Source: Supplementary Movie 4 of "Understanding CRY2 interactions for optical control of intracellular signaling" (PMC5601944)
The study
The authors change charged residues of the Arabidopsis photoreceptor CRY2 (residues 1-498), which under blue light can bind its partner CIB1 and can also bind itself, and test in living cells what this does to each interaction.

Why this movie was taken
It compares CRY2 variants with altered C-terminal charge. COS7 cells express mCherry-tagged CRY2 (red, the channel shown) plus CIB1-GFP-Sec61, which is anchored in the endoplasmic reticulum (ER) membrane with CIB1 facing the cytosol (GFP not shown). Seven labelled panels, each a cell region: top, wild type (wt), R489E, R489D (arginine 489 replaced by a negative residue); bottom, CRY2 cut after residue 488 with one to four negative residues added (E, EE, EED, EEDD). Epifluorescence, 100x objective. Blue light pulses of 200 ms every 2 s for 20 s; printed clock 0 to 20 s. No scale bar visible.

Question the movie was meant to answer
How does the distribution of CRY2 in the cell change during blue light, and does it differ between the variants?

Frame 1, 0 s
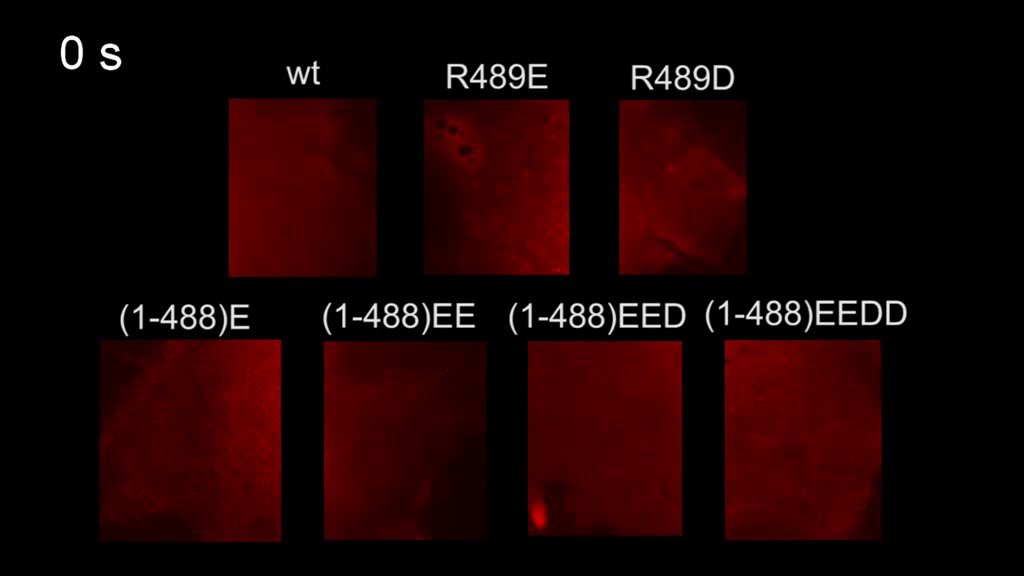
Each COS7 cell carries two halves of a light switch: mCherry-CRY2, free to diffuse through the cytosol, and CIB1 held on the cytosolic face of the ER by Sec61. From other work, blue light excites the flavin bound to CRY2, and within seconds the photoreceptor becomes able to bind CIB1 and to self-associate. CIB1 binding should drain CRY2 from the cytosol onto ER tubules and sheets, while self-association should gather it into bright puncta, possibly on the ER itself, since a CRY2 oligomer could crosslink several CIB1 anchors. The variants test whether negative charge at the C-terminal end of this CRY2 fragment weakens self-association while sparing capture by CIB1.

At 0 s CRY2 looks mostly unengaged. In wild type and most variants mCherry is smooth, with no clear ER network, as expected for soluble protein filling the cytosol; out-of-focus light in epifluorescence could hide a small bound fraction. R489E is slightly grainy, and its sharp dark holes are probably vacuoles or other organelles that exclude CRY2. R489D has a few faint bright spots and a dark crease, and the EED cell has one bright body; as these are already present, they cannot be counted later as a response to the pulses. Brightness differs between cells, probably through expression and thickness, so each needs comparing with its own start.

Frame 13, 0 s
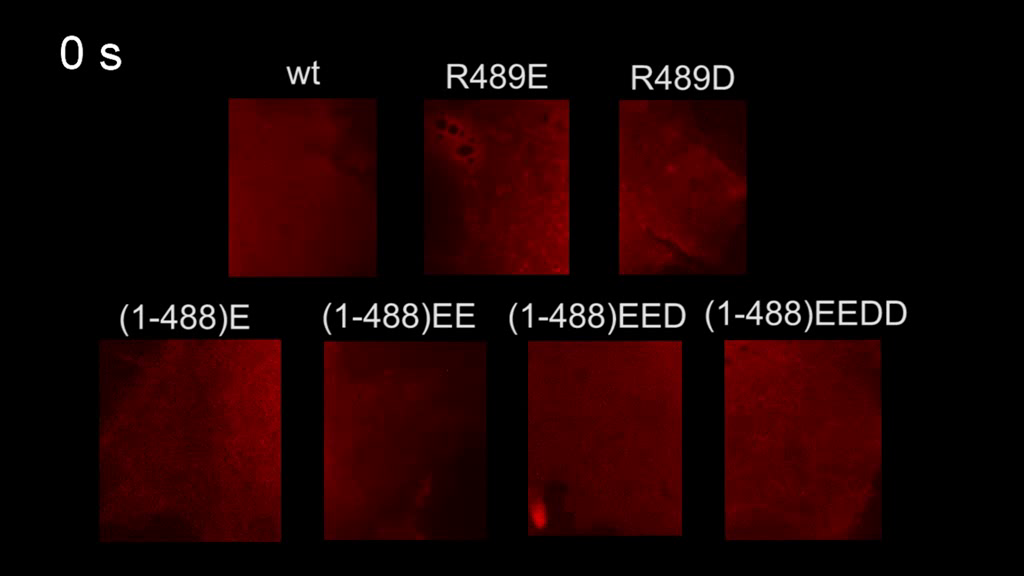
CRY2 has not visibly redistributed in any of the seven cells. mCherry still fills the cytosol, no ER network has emerged and no new puncta have formed, so neither capture by CIB1 nor self-association can be seen yet. The clock still reads 0 s, and the slight sharpening of texture is probably video compression settling on a held image, so this interval says nothing about how stable the unbound state is or how fast CRY2 responds.

The clearer view does refine the baseline: (1-488)E and, more faintly, (1-488)EEDD are finely mottled rather than fully smooth, and R489E is distinctly grainy. This probably reflects uneven cytosol between organelles that exclude CRY2, although a little binding to the ER or small oligomers before the pulses cannot be ruled out. A light response in these variants will therefore have to show as a sharper network or brighter puncta than this existing grain.

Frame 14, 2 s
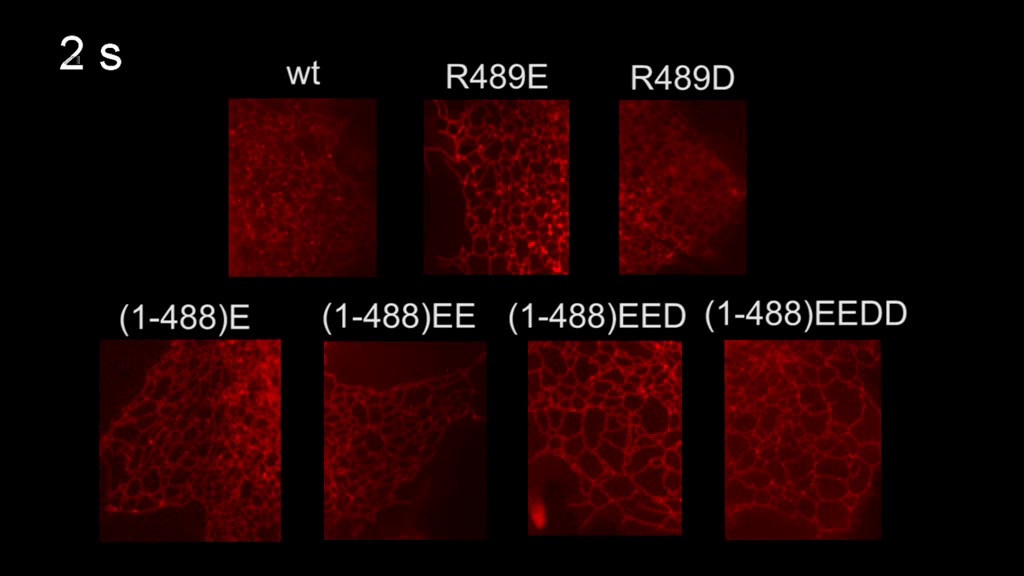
Within 2 s, after no more than a pulse or two, CRY2 has left the cytosol for the ER in most cells. In R489E and all four (1-488) variants, mCherry now traces polygonal tubules and three-way junctions while the cytosol in the meshes darkens, as expected if CIB1-Sec61 captures photoactivated CRY2. The ER was probably already there and has simply been revealed. A soluble protein should diffuse across these small meshes in about a second or less, so capture can be this fast without active transport. Adding up to four negative residues clearly leaves CIB1 binding working, although its strength is not measured here.

Wild type has turned grainy, with short segments and small bright dots on a remaining haze. R489D shows a blurred fine mesh across much of the cell, brightest on one side. The dots could be early CRY2 oligomers on the ER, but dense ER or out-of-focus light could look similar. R489E's brightest nodes lie in its previously grainy region, so some of that grain may have been ER-associated CRY2.

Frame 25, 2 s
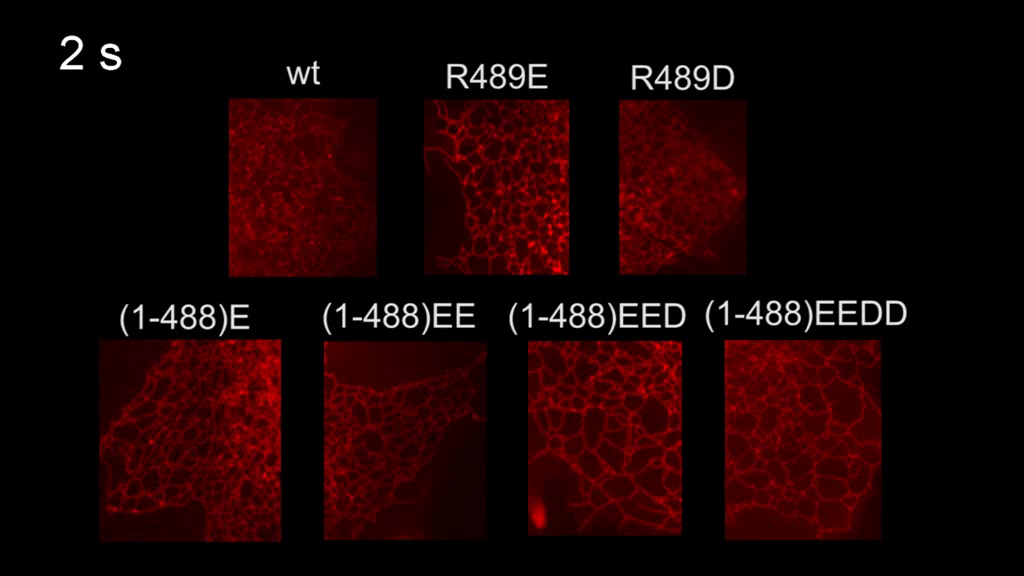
CRY2 has not visibly moved in any cell. The clock stays at 2 s and the tubules and junctions keep their places, so this is probably the same exposure held on screen. It cannot show whether capture by CIB1 is still progressing or whether oligomers are growing. From other work, CRY2-CIB1 capture reverses on a timescale of minutes (PMC4589684), so little release would be expected between pulses anyway.

The image resolves slightly better, and R489D's fine mesh can be followed across much of the cell, so its ER recruitment is broad. Wild type also looks more like a dense, fine network with a few small dots on it. Its haze may therefore come partly from closely packed or out-of-focus ER rather than from CRY2 left in the cytosol. Those dots have not brightened or merged, so self-association is still unproven; sustained growth over later pulses would support it.

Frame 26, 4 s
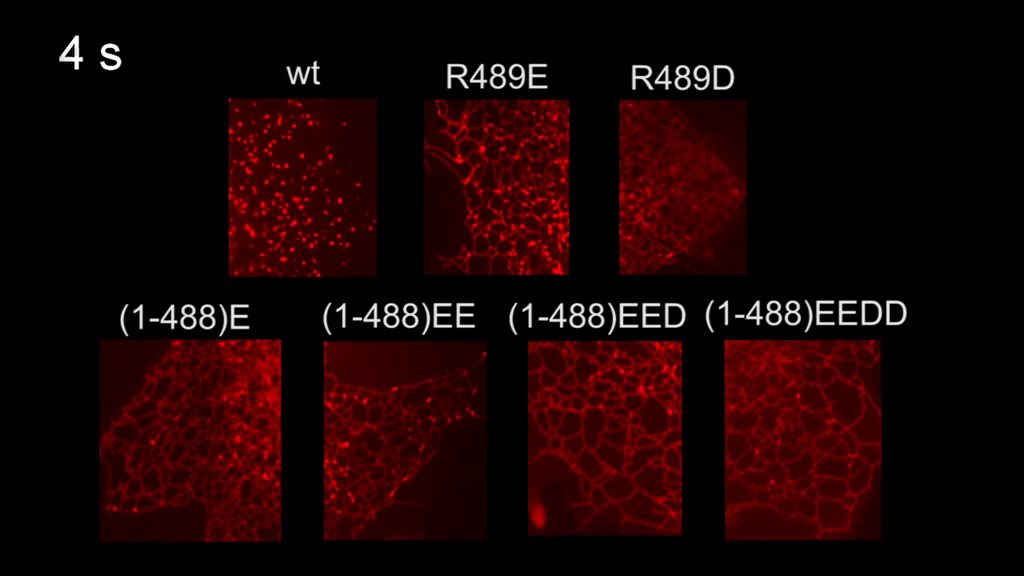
Wild-type CRY2 has gone from lining the ER to clustering: within one 2 s step its fine network and haze have given way to scores of separate bright puncta, with almost no tubules still traced. This supports the self-association left unproven at 2 s. CRY2 oligomers probably crosslink several CIB1-Sec61 anchors, which slide in the ER membrane and gather into patches, draining the tubules between them. Lateral diffusion over a micron or so could plausibly do this in seconds. The ER need not have fragmented, since mCherry reports CRY2, but without an ER marker that cannot be excluded.

The variants keep their networks, so CIB1 capture persists with much less clustering. They are not free of it: R489E's junctions have brightened, and (1-488)EE gains distinct dots on tubules and along the cell edge. (1-488)E and R489D show weaker spots, while EED and EEDD stay mostly continuous. Expression differences could contribute to this ranking.

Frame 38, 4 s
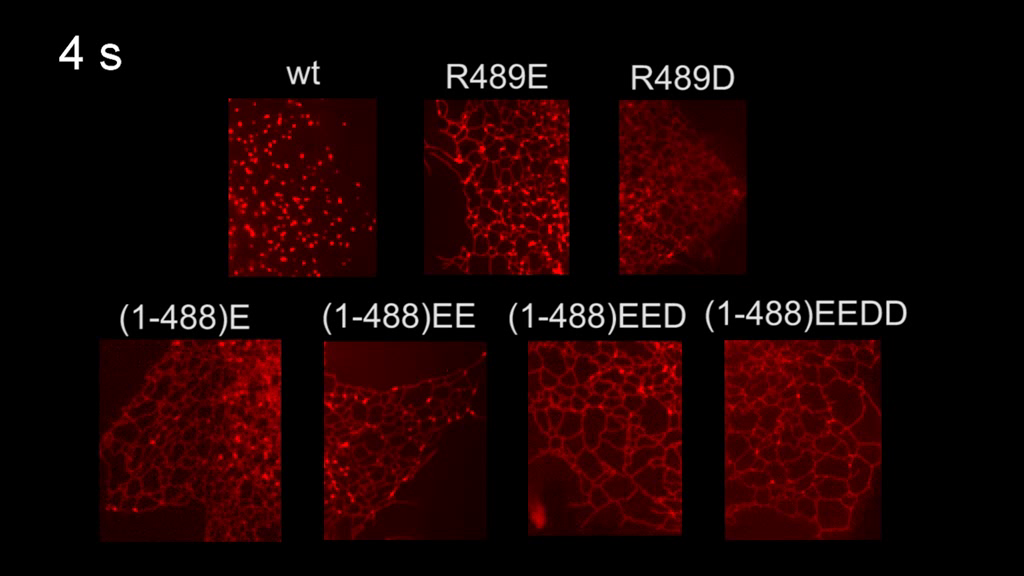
CRY2 has not visibly redistributed in any cell. Wild-type puncta and the variants' ER tubules and junctions keep their places while the clock stays at 4 s, so this is probably one exposure held on screen. It therefore cannot show whether wild-type clusters have stopped growing or whether the variants' ER-bound CRY2 is stable.

The slightly crisper image does show (1-488)EEDD with a few small dots, mostly at tubule junctions, on an otherwise continuous network. These could be small CRY2 oligomers, so even four added negative residues may not abolish self-association. They could equally be junctions, where several tubules meet and more membrane-bound CRY2 falls within one blurred spot. Later pulses can separate the two: oligomers should brighten and drain the neighbouring tubules, as appears to have happened in wild type, whereas simple junctions should keep a steady brightness relative to their tubules.

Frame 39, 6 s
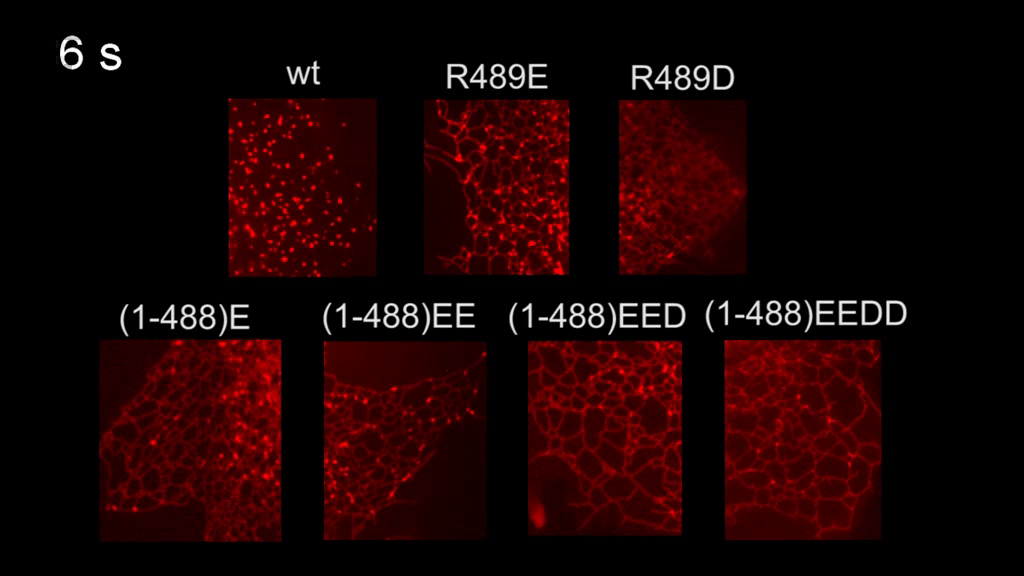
Wild-type CRY2 appears to have nearly finished clustering, while (1-488)E is still slowly following. The roughly 100 wild-type puncta are about as numerous and bright as at 4 s and stay largely in place. Most ER-bound CRY2 was probably already gathered, and large crosslinked patches should diffuse slowly.

(1-488)E gains brighter spots in its dense, probably thicker region, and the share of its mCherry held in bright spots rises by about half, while its peripheral tubules remain traced. R489E, (1-488)EE and R489D change little: R489E's spots and the tubules at its margin keep nearly the same brightness, so its oligomers are not visibly drawing more CRY2-CIB1 complexes out of the membrane in this step. Self-association in these variants therefore looks slowed or weakened rather than abolished.

EED and EEDD keep continuous networks, with only slight tubule shifts that fit ordinary ER movement. EEDD's dots persist without clearly brightening or draining their tubules, which favours simple junctions, though small stable oligomers remain possible.

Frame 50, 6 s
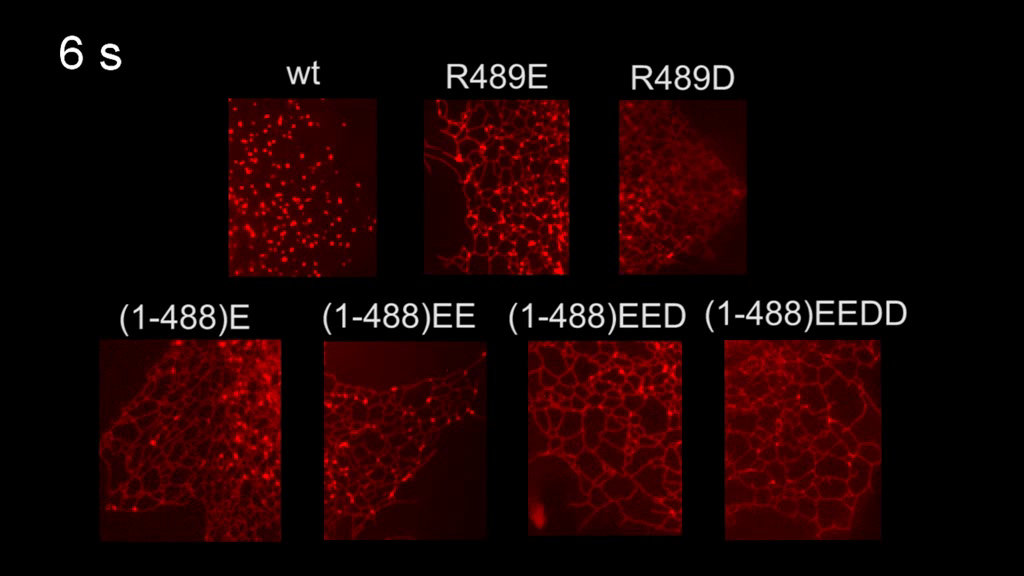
CRY2 has not visibly redistributed in any cell. Wild-type puncta and the variants' tubules and junctions hold their places while the clock stays at 6 s, so this is probably one held exposure, and it cannot show whether R489E or (1-488)E is still clustering.

The slightly crisper image does show that R489E's bright spots sit on a still connected ER network, and that its tubules at the cell margin remain clearly traced. Much of its CRY2 therefore probably remains spread along the membrane, bound to CIB1, even beside the spots.

(1-488)EED also has several bright nodes where its ER is most tightly meshed, while its wide peripheral tubules are even. Overlapping tubules could explain these nodes, but small CRY2 oligomers cannot be excluded without growth over later pulses.

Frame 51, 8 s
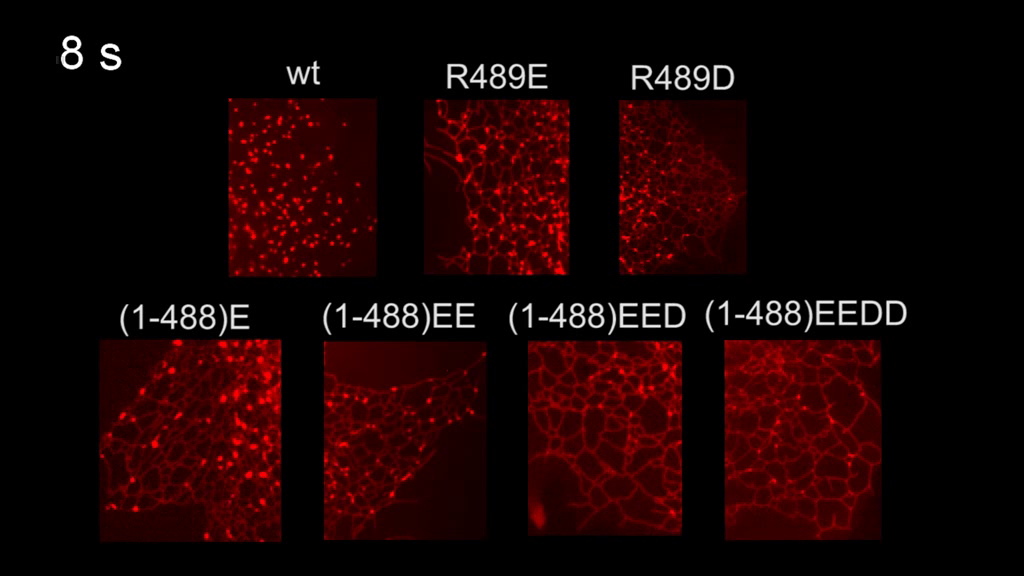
Self-association is now overtaking simple ER lining in (1-488)E. Large bright CRY2 puncta fill its dense region and dot its peripheral edge, where mostly fine tubules were traced at 6 s, and the share of mCherry in bright spots more than doubles. The peripheral tubules between puncta are about as bright as before, so draining is not yet visible; the gathered CRY2-CIB1 complexes probably come from many tubules. The clustering comes after the wild-type jump, as expected if one added negative residue delays it, though expression could also set the lag. Its abruptness is uncertain: the ER away from the puncta also changes more than in earlier steps and the cell-free background rises, so the recording may have been refocused or interrupted here.

R489D gains many small dots along a now sharp network, but the whole mesh sharpens and even its cell-free background falls by about a sixth, so better focus probably accounts for much of this. Its earlier haze was probably partly blurred ER rather than cytosolic CRY2. R489E's spots barely brighten.

Wild-type puncta barely change, as expected near completion, and (1-488)EE shows slightly more distinct dots. (1-488)EEDD also gains brighter dots, while its tubules stay lined, which favours small growing oligomers over simple junctions. EED keeps continuous tubules with nearly steady nodes.

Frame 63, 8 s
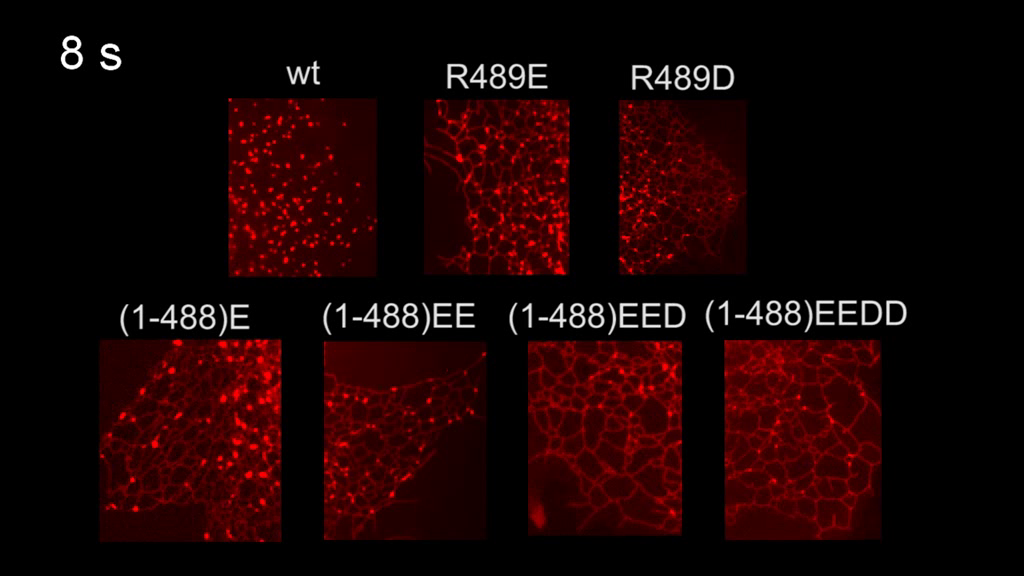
CRY2 has not visibly redistributed in any cell. Puncta, tubules and junctions all hold their places while the clock stays at 8 s, so this is probably one held exposure, and it cannot show whether (1-488)E is still clustering or has levelled off.

The held view does show two CRY2 pools coexisting in (1-488)E and (1-488)EE: bright puncta sit on or beside ER tubules that still carry mCherry and connect into a mesh. Wild type shows almost no such tubule pool. One explanation is that weaker self-association leaves many CRY2-CIB1 complexes mobile along the membrane, while wild-type oligomers trap nearly all of them. A slower approach to the same end state would look similar now, and later pulses should distinguish the two.

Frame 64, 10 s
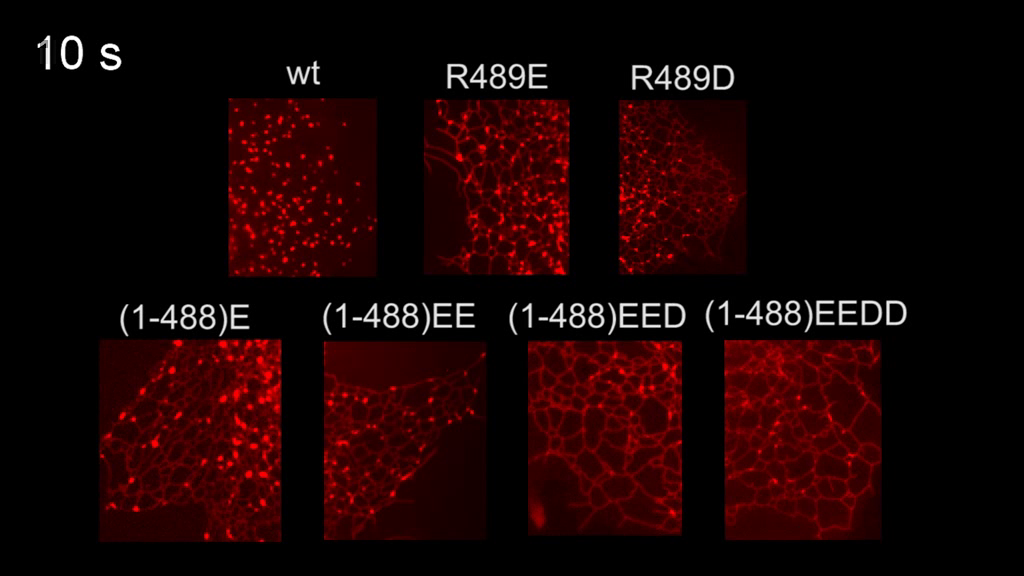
CRY2 redistribution has slowed to small adjustments in every cell. (1-488)E, whose clustering rose sharply between 6 and 8 s, now keeps nearly the same puncta, and its peripheral tubules still carry mCherry. (1-488)EE likewise keeps dots and tubules side by side. This modestly favours a lasting balance between clustered and mobile CRY2-CIB1 complexes over a slow approach to the wild-type state, but one 2 s step cannot exclude a slow drift.

R489E changes little: its spots hold about the same share of mCherry and its tubules remain well traced, so clustering is still partial and there is no clear sign of spots growing or joining.

In (1-488)EED and EEDD, some tubules and meshes shift slightly, as in ordinary ER remodelling, and the bright nodes neither grow clearly nor drain adjoining tubules in this step. Most CRY2 stays spread along the membrane even after repeated pulses, consistent with working CIB1 capture and weak self-association. Wild-type puncta are essentially unchanged.

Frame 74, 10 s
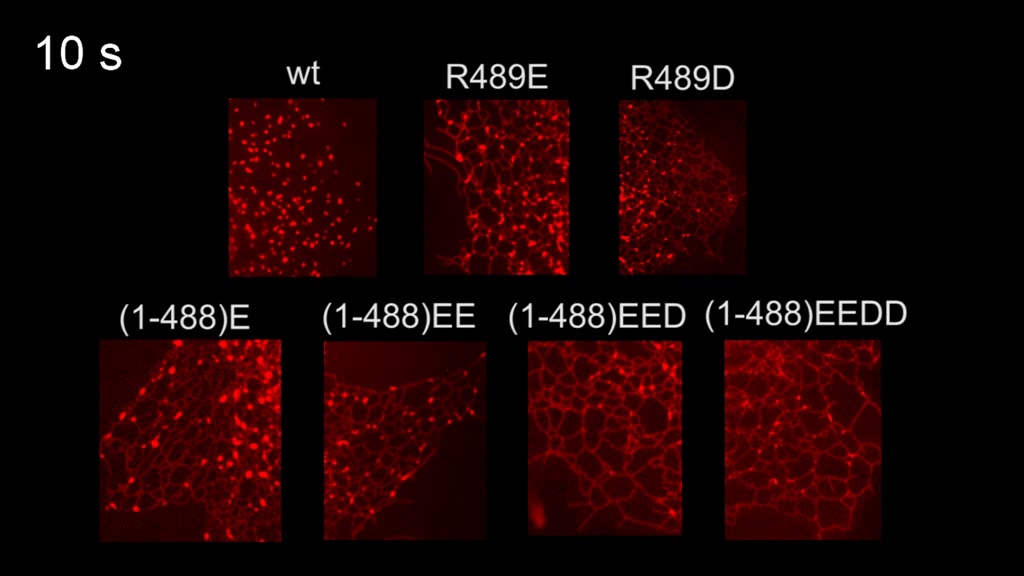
CRY2 has not visibly redistributed in any cell. Puncta, tubules and junctions keep their places while the clock stays at 10 s, so this is probably one held exposure, and it cannot show whether R489E's spots are merging or whether the mixed state in (1-488)E and (1-488)EE is stable.

The held view does show that clustering varies within a single cell. In R489E and R489D, bright CRY2 spots crowd the densely meshed ER, whereas the outlying tubules carry fainter, mostly even mCherry. Oligomer growth probably depends on how many CRY2-CIB1 complexes nearby membrane can supply, so denser ER could favour it, although overlapping tubules would also brighten such regions. Density cannot be the whole explanation, because (1-488)E and (1-488)EE also carry distinct puncta along their thin cell edges. Comparisons between variants are therefore safest between similarly sparse ER regions.

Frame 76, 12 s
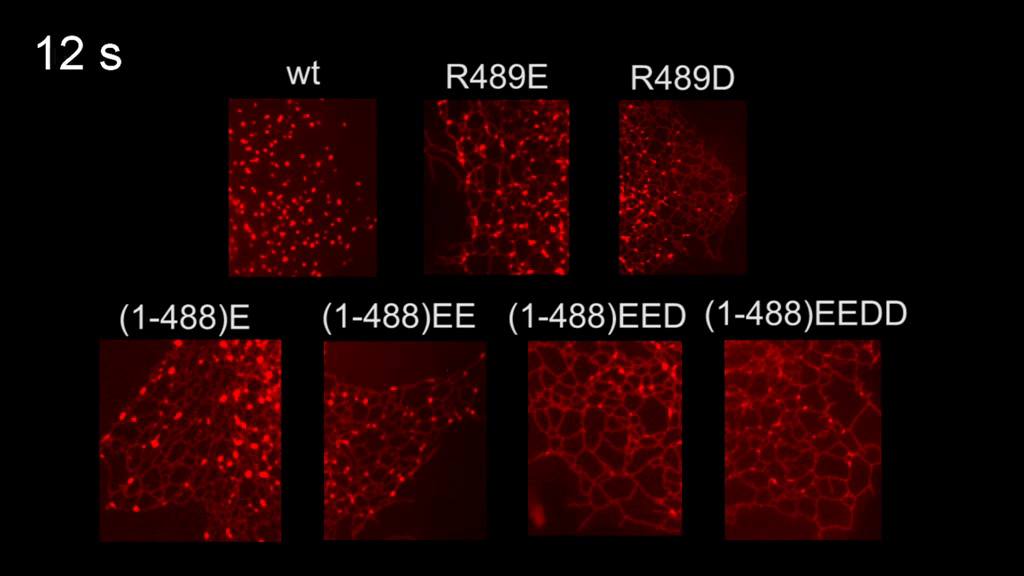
R489E's CRY2 is seen on a visibly rearranged ER, but how fast this happened is uncertain. Its tubules change more in this one step than over the preceding 8 s, and the whole region darkens together, with even the cell-free background falling by about a quarter. A focus change or an interruption of the recording is therefore likely, besides real ER movement. Spots at the margin have shifted or changed shape, one now stretching along its tubule, and thin tubules look dimmer, but none of this can be credited to CRY2 alone. A stretched spot could be a loose or dividing cluster, several small clusters in a row, or ER seen at a different focus.

The other cells change little. Wild-type puncta stay put, and (1-488)E and (1-488)EE keep puncta beside mCherry-lined tubules for another pulse, which strengthens the case for a lasting mixed state. (1-488)EED's nodes in its dense ER are about as bright as before and its tubules are not draining, so oligomer growth is not visible there. (1-488)EEDD keeps the small dots it had gained by 8 s and remains mostly spread along the membrane.

